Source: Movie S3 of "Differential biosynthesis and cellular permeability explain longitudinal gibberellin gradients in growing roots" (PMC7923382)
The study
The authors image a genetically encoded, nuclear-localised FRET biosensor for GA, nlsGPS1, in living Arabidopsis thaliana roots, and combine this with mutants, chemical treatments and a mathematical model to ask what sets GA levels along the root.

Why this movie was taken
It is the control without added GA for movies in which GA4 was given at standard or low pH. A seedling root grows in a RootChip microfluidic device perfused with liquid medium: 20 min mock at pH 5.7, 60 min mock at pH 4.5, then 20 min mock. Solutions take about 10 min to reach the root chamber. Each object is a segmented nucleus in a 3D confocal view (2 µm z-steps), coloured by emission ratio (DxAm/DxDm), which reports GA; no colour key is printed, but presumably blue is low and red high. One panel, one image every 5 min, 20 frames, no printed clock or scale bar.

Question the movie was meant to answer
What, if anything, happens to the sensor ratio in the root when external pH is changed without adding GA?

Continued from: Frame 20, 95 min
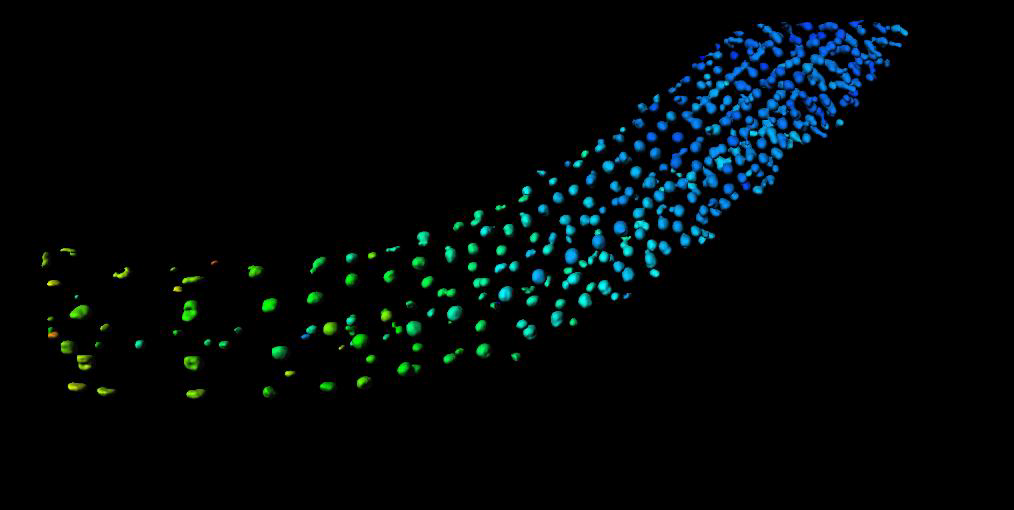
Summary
The nlsGPS1 sensor reports a GA gradient, low in dividing cells and rising as cells elongate, as found before (PMC12684920). GA synthesis, breakdown and movement set such gradients, and a more acidic wall should favour GA entry. Turgor-driven expansion in the elongation zone carries the meristem forward, and the gradient travels with it.

From 0 to 30 min, at pH 5.7, the root grew steadily and most dividing cells drifted slowly to lower ratios from about 5 min. Acid should have arrived at about 30 min. Elongation doubled by 35 min, peaked at about seven times baseline from 35 to 40 min, was still about six times at 45 min, and then declined to about three times by 60 min and below twice to about twice by 80 to 90 min, with a modest upturn at 95 min. Bending became clear from 40 to 45 min and continued in every later interval at about 2 to 4° per 5 min, also beneath the field shifts around 55, 65 and 80 min. At 40 min nuclei in all zones rose slightly in ratio; the rise held to 45 min, was about half gone by 55 min and had gone by about 65 to 70 min. Ratios then kept drifting down. Standard-pH medium was due only at about 90 min.

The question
Low external pH without added GA produced no large or sustained rise in sensor ratio, and the gradient kept its orientation throughout. It was not wholly without effect: about 80% of tracked nuclei rose together between 35 and 40 min, by about 3% of the displayed range, as acid should have arrived and growth surged. In the companion movies GA4 at pH 4.5 shifted the displayed ratio roughly ten times as much or more, and it stayed raised, if the displays are scaled alike. The brief rise could be a pH effect on the sensor, slight GA retention, or altered sampling in a fast-moving root. The later decline resembles the drift already present before acid, so acid need not cause it; that drift could also hide a small lasting step. The movie thus answers clearly, for this root, that acid alone causes no large lasting increase, but only partly whether pH has any effect. About five minutes of expected washout cannot test reversal, and one root without a printed ratio scale cannot exclude opposing GA and sensor effects that cancel.

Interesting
First, acid triggers a burst of elongation with almost no change in the GA readout. Both companion roots sped up when GA4 came at pH 4.5, and one clearly did not with GA4 at pH 5.7. Elsewhere, raising external pH slowed root growth and re-acidification restored it (PMC13384898). Acid growth therefore probably does not need a rise in GA. Confidence is high in the burst and good in its link to acid; a wall-pH reporter, a GA-deficient mutant and a constant-pH control would test the rest.

Second, the root bends by differential elongation, mainly after the burst begins. Convex-flank nuclei separated more than those opposite in every interval from 40 to 95 min, perhaps through asymmetric auxin, gravity or chamber contact made visible by faster growth. I am confident of the bending but not its cause. Auxin-response and wall-pH reporters, with the root reoriented, could test this.

Third, a file of larger nuclei at the start of elongation usually stayed lower than its neighbours from 65 min, despite flicker at 90 min. Cell types may differ in GA, or in sensor readout. Confidence is moderate; cell-type markers and a non-responsive sensor would help.

